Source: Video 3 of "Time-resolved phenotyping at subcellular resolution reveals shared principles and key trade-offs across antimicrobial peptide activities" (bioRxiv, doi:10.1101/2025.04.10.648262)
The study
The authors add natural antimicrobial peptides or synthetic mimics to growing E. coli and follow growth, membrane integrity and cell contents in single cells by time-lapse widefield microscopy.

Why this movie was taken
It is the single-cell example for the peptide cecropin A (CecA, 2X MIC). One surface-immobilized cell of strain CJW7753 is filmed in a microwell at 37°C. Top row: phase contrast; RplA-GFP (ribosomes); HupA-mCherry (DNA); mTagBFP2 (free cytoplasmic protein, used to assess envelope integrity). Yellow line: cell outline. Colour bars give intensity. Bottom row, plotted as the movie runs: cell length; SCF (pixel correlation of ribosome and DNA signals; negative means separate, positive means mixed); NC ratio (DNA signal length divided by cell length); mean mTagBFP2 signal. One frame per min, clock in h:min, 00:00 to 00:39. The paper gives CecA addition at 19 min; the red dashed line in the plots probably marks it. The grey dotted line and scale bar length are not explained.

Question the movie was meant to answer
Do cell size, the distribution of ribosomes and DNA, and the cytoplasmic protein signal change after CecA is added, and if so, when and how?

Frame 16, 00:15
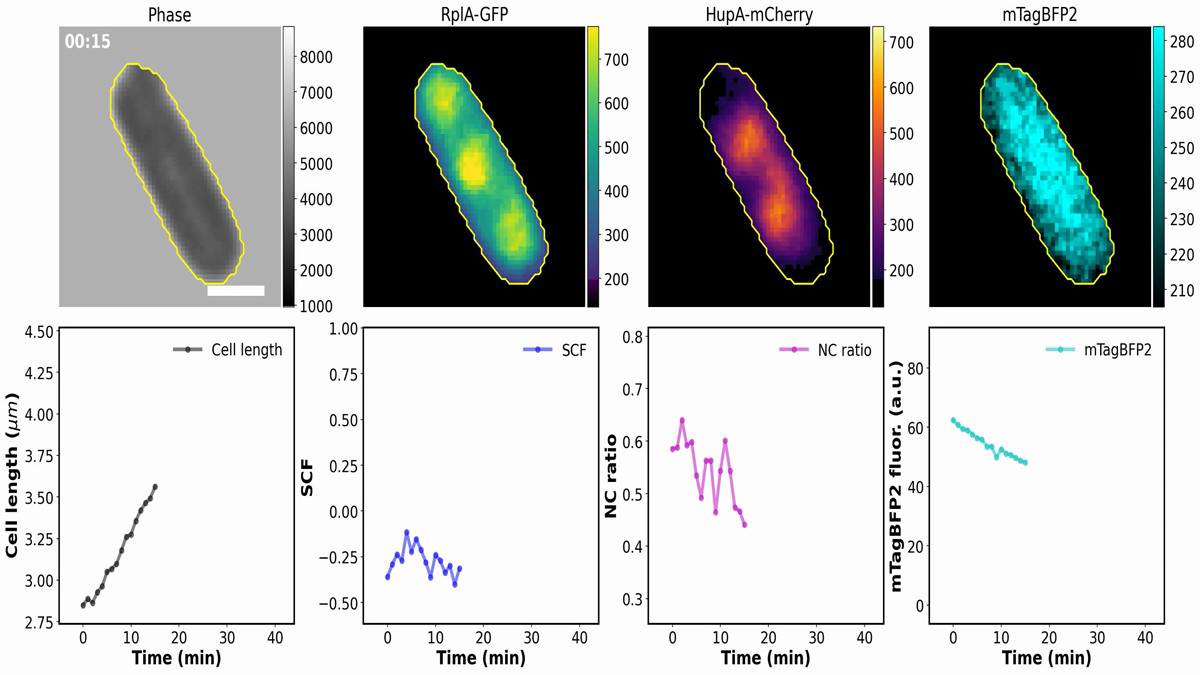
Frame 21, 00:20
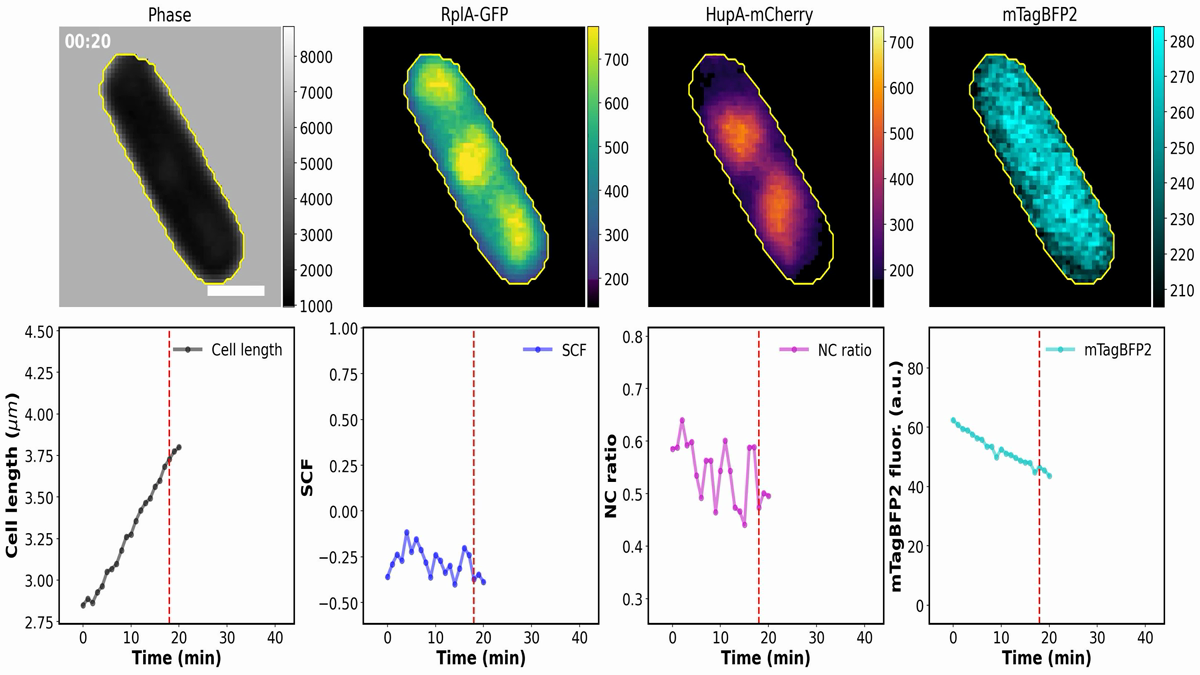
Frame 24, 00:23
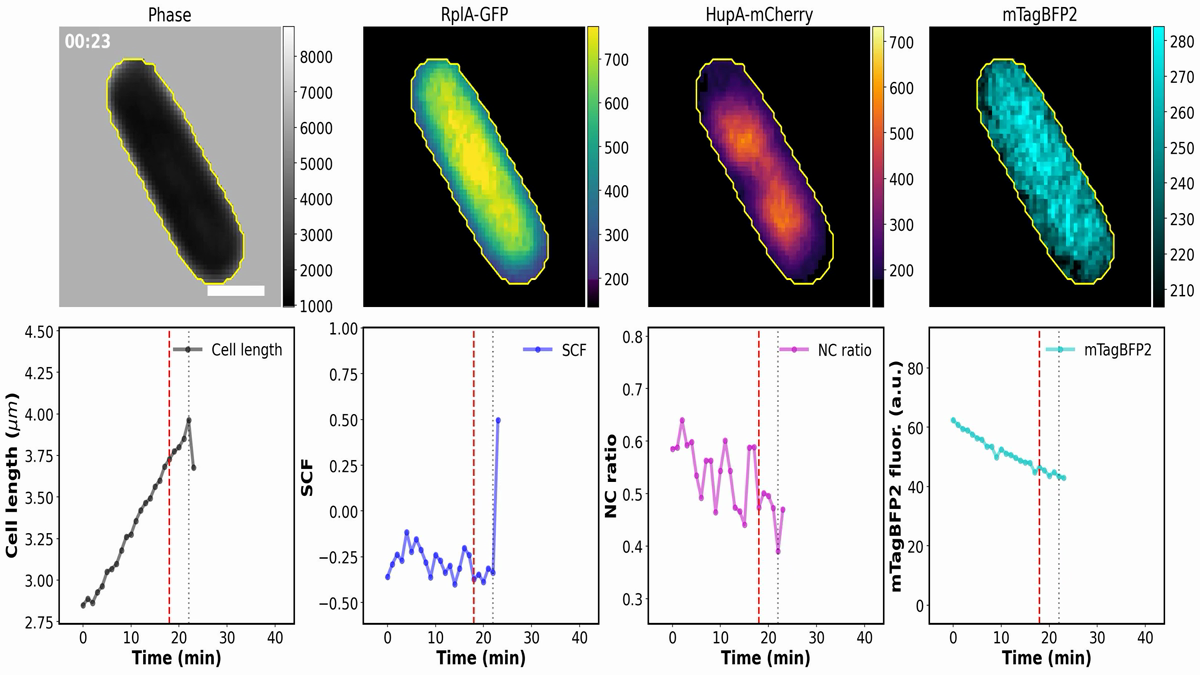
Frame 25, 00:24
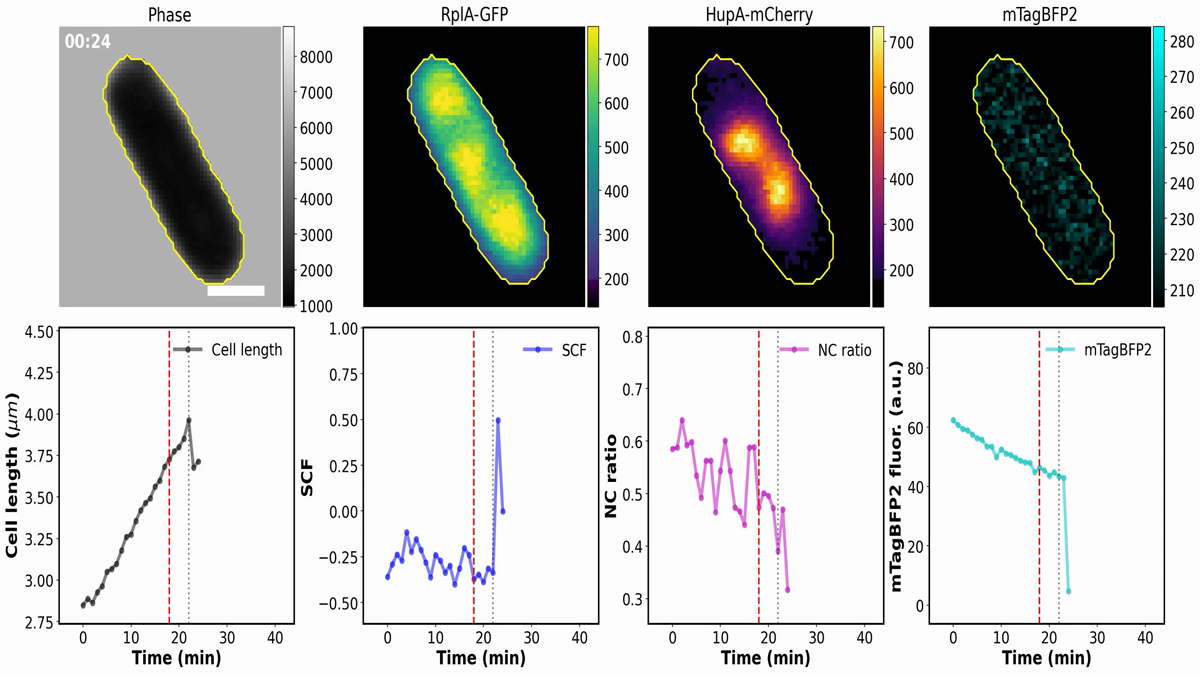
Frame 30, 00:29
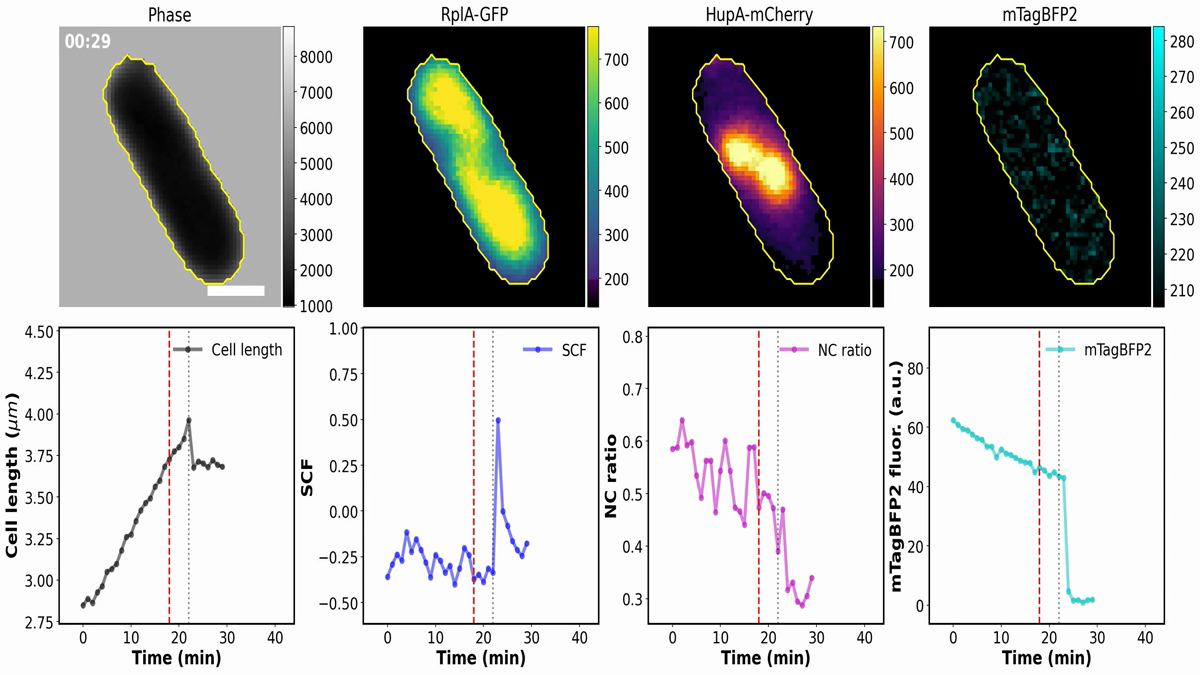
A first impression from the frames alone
Ribosome–DNA mixing is a transient that begins to reverse within about a minute. Frames: the three RplA-GFP concentrations dissolve into one axial band at 00:23 (SCF about +0.50). At 00:24 polar and mid-cell concentrations return (SCF about 0), and SCF is negative again from 00:25. The background treats positive SCF as mixed, but not as a state lasting about one frame. Inference: rapid polysome disassembly or nucleoid loosening lets ribosomal particles spread, then condensing DNA expels them. Alternative: an even ribosome distribution in a rod can correlate positively with a central nucleoid in widefield, so +0.50 need not mean entry into the DNA mesh.

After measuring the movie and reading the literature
Ribosomes and DNA mix only briefly under cecropin
In the one filmed cell, ribosomes spread evenly in the single one-minute frame in which the cell shrinks under cecropin A, and a minute later are already being excluded from the compacting DNA again; the paper reports this itself, and the "mixed" score is what an evenly spread protein would give.

What is not shown comes first: the cause. Polysomes, mRNA and ions are not imaged, and one frame per minute cannot order mixing, shrinkage and compaction. I could test one cecropin A cell and one PR-39 cell.

In the cecropin A cell, ribosomes sit in three territories, at both poles and between two DNA lobes, and the ribosome-DNA correlation (SCF) is -0.28 ± 0.07. In the frame where the cell shrinks, 00:23, the territories vanish and SCF is +0.49; at 00:24 it is 0.00 and at 00:25 -0.08. Intensities decoded from the colour maps give the same transient: -0.30, +0.52, +0.04, -0.05. The DNA image stays sharp, so blur does not explain it.

The movie has its own control: soluble mTagBFP2 has not yet leaked. Treated equally, ribosomes and mTagBFP2 score +0.58 and +0.53 against DNA when smoothed, +0.35 and +0.33 at equal noise, and +0.14 and +0.11 with cell thickness removed. Of 22 usable frames up to then, only this one has ribosomes as evenly spread as mTagBFP2. So exclusion from DNA is lost, with no sign of enrichment in DNA; the first reader's alternative is right there. A uniform-cell model scores higher, +0.65, so slight residual exclusion is possible. One minute later the thickness-corrected value is -0.34, as DNA condenses. The mid-cell focus does not recover, leaving two outer territories.

The PR-39 cell mixes and re-segregates over tens of minutes, so a one-minute transient is not a property of mixing in general. Polysome loss is the authors' reading and plausible; volume or ion change, or charge screening, could also contribute. Nucleoid loosening has little support in this cell.

The source paper reports the finding: text, Fig 3B (this cell), Fig 3C (314 cells, peak about one frame wide). Fig S4 shows slower class II versions; Fig S5 has no SCF. The nearest outside paper, on LL-37, shows lasting partial mixing.

What remains is a caution about the measure. mTagBFP2 scores above zero in 22 of 22 CecA frames up to 00:23 and 76 of 76 PR-39 frames, despite the erosion meant to remove geometric correlation. PR-39 SCF is positive in 52 of 76 frames, yet ribosomes match mTagBFP2 in 3. Zero is therefore not neutral in these two cells. The offset varies, the pixels come from display video, and whether this changes the 314-cell average is untested.

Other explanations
(a) Focus, motion or blur, 3%: HupA sharpness unchanged; GFP-only blur of about 6 native pixels needed.
(b) Geometry alone, no redistribution, 3%: outline changes little while SCF swings 0.8, and the axial territories vanish after dividing by the uniform model. Geometry does set the level that even spread reaches.
(c) Nucleoid loosening as driver, 10%: axial HupA variation falls only 0.44 to 0.39, NC rises 0.39 to 0.47, within earlier scatter. In its favour: Fig 3C also has a small NC upturn at the peak, and in the PR-39 cell NC does rise clearly with SCF.
(d) Sudden volume or ion change at membrane failure, about 30%: mixing falls in the same frame as shrinkage from 3.96 to about 3.68 µm. Against: 1 PR-39 cell mixes without shrinkage.
(e) Peptide charge screening between DNA and ribosomes, about 15%, overlaps (d): proposed for LL-37, untested here.

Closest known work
Nearest is the source preprint itself (opened): same cell, same transient, 314-cell average. Nothing about the observation is left as new.
PMC6338858 (opened), LL-37 on E. coli: nucleoid expands somewhat and DNA-ribosome mixing increases, measured at t > 15 after treatment; a uniform radial model is drawn for comparison. Differs: lasting, partial, no quick reversal or compaction. It cites a widefield cecropin A study (its ref 70, not found open) with "essentially complete merging" at long times, unlike Video 3.
PMC4488752 (opened): free subunits mix with nucleoids, 70S polysomes do not; rifampicin mixing in 10-20 min, nucleoid contraction in 0-5 min. No peptide.
PMC12187137 (opened in passages): polysome exclusion and its reversal about 9 min after rifampicin; uniform RplA-GFP background taken as free ribosomes or subunits. No peptide.
Left as new, not found in these passages: the mTagBFP2 calibration of the SCF in the same cell (2 cells).

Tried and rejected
Blur (rejected). Mask dependence: six erosions, transient survives all, the sign at 00:24-00:25 does not. Saturation minor at the transition, not later. HupA bleed-through into mTagBFP2: unlikely, its smoothed correlation drops after leakage (+0.53 to +0.29, later about -0.05 to +0.40) while HupA brightens. My first comparison, raw ribosomes against smoothed mTagBFP2, was unequal; redone with equal smoothing and noise, same conclusion. My earlier statement that the PR-39 cell is evenly mixed for 10-15 min is withdrawn: only 3 of 76 frames match mTagBFP2. The earlier range of +0.4 to +0.8 in both movies is also withdrawn for PR-39. A digitised 0.87 at 31 min is a line-reading error. The original cecropin A ribosome/DNA study was searched for and not found open.

